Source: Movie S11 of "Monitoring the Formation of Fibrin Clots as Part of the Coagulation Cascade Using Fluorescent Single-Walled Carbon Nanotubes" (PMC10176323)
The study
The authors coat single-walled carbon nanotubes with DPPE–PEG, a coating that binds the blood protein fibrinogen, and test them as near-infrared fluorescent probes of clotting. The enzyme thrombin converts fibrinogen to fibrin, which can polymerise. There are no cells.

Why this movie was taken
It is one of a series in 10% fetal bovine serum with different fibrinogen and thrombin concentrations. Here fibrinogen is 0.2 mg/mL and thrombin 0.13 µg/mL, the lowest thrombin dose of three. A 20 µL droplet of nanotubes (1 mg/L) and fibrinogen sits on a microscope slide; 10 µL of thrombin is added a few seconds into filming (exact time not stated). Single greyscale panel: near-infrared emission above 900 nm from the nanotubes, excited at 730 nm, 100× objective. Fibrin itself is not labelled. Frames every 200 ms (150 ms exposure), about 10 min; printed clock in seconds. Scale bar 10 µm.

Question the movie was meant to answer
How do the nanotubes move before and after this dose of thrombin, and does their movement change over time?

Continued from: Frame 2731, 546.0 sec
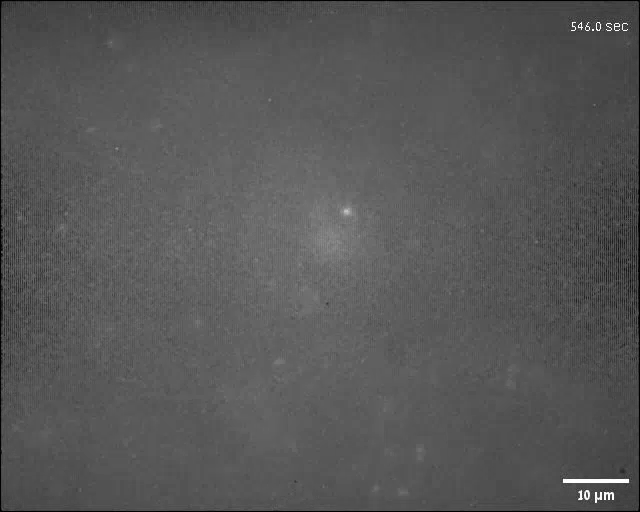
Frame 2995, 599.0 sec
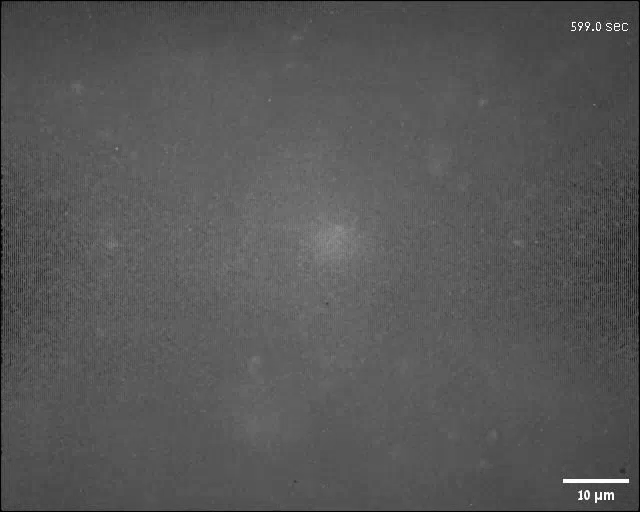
Fibrin still does not hold the nanotubes after about ten minutes: at this thrombin dose no probe in the view stays in one place for several seconds. Soon after the bright one at 546 s, a probe close by at 550 s moves about 4 µm, then 3 µm, in successive seconds and is gone by 553 s. Another right of centre at 572 s is gone by 581 s. The matched test in another droplet of the same study does find probes that hold position after the likely addition, so an arrest here should have been noticed. A faint, broad haze below and left of the centre stays put, but it was there from the first seconds, so it is background or surface material, not a clot.

Probes still spread at about 1.7 µm²/s over one second, somewhat less than early on, and they remain about a third as numerous as at the likely addition. Purified fibrinogen with 1 nM thrombin can take several minutes to clot (PMC9477365), within this movie's span. Serum inhibitors may limit cleavage, although antithrombin acts much faster with heparin (PMC12564035) and none is stated here. Alternatively, serum proteins may cover the coating so that probes slip through wide pores. A clot elsewhere in the droplet also remains possible.

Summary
Thrombin cuts fibrinopeptides from fibrinogen, and the resulting fibrin monomers can assemble into protofibrils, fibres and a gel. Fibrin is unlabelled here, so the fibrinogen-binding nanotubes report it only indirectly: a connected mesh that binds or cages them should stop them moving.

From 0 to 22 s the nanotubes move freely in liquid, spreading at roughly 2–3 µm²/s. Between 22 and 23 s the diffuse emission drops by about 40% and stays low. Four other droplets of the study dim just as suddenly at about 23–24 s, and the sharp probes here lose neither brightness nor number, so this is most likely the thrombin addition and not a change in excitation or display. Afterwards no probe holds its place for several seconds at any time to 599 s. The clearest track, at 382–399 s, wanders over about 10 µm at roughly 2 µm²/s. From about 40 s sharp probes become steadily fewer, reaching half by about two minutes and about a quarter near four minutes, then staying near a third apart from a brief partial recovery around 350 s. Oligomers or an open mesh may have formed unseen, but no fibrin network visibly arrests the probes in this focal region.

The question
Nanotubes move freely before the likely thrombin addition and remain mobile afterwards, with no arrest. The same test finds probes held in place after the dimming, and none before it, in another droplet from the study, so arrest could have been detected here.

Movement may slow modestly. Over one-second steps the whole field gives about 2.7 µm²/s before addition (a loose estimate), about 2.4 µm²/s at 24–120 s and about 1.7 µm²/s at 480–600 s. The fall of about a third between the last two is just outside their errors, but weak drift, evaporation or a changing mix of probes could produce it, so it does not show fibrin drag. Spots matched 9–13 s apart are barely more common than chance and carry no information. Tracking at the original 200 ms interval would tighten this, and the result applies only to this focal region and dose.

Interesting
First, the probes stay mobile although thrombin is nanomolar, while purified fibrinogen with 1 nM thrombin can clot in several minutes (PMC9477365). Serum may inhibit thrombin, or serum proteins may block nanotube attachment while fibrin forms. I am confident that arrest is absent here, but not of its cause. Labelled fibrinogen, a fibrinopeptide A assay and a serum-free control would separate these.

Second, some bright probes are elongated and turn: one near the upper edge rotates by about a right angle between 50 and 51 s, and the one at 382–399 s alternates between long and round. Long tubes or stiff bundles tumbling in liquid explain this best; the broad patch at 407 s was a compact spot one second earlier and had simply left focus. Fibrin-bridged clusters are possible but have no support here. Tracking size, orientation and diffusion together, against a no-thrombin control, would test this.

Third, the threefold loss of sharp probes is real, not a passing lull, but its cause is open. Surface adsorption, clustering, sinking or focus drift could each deplete this plane. Counting probes at several depths, with and without thrombin, would show whether fibrin has a part in it.

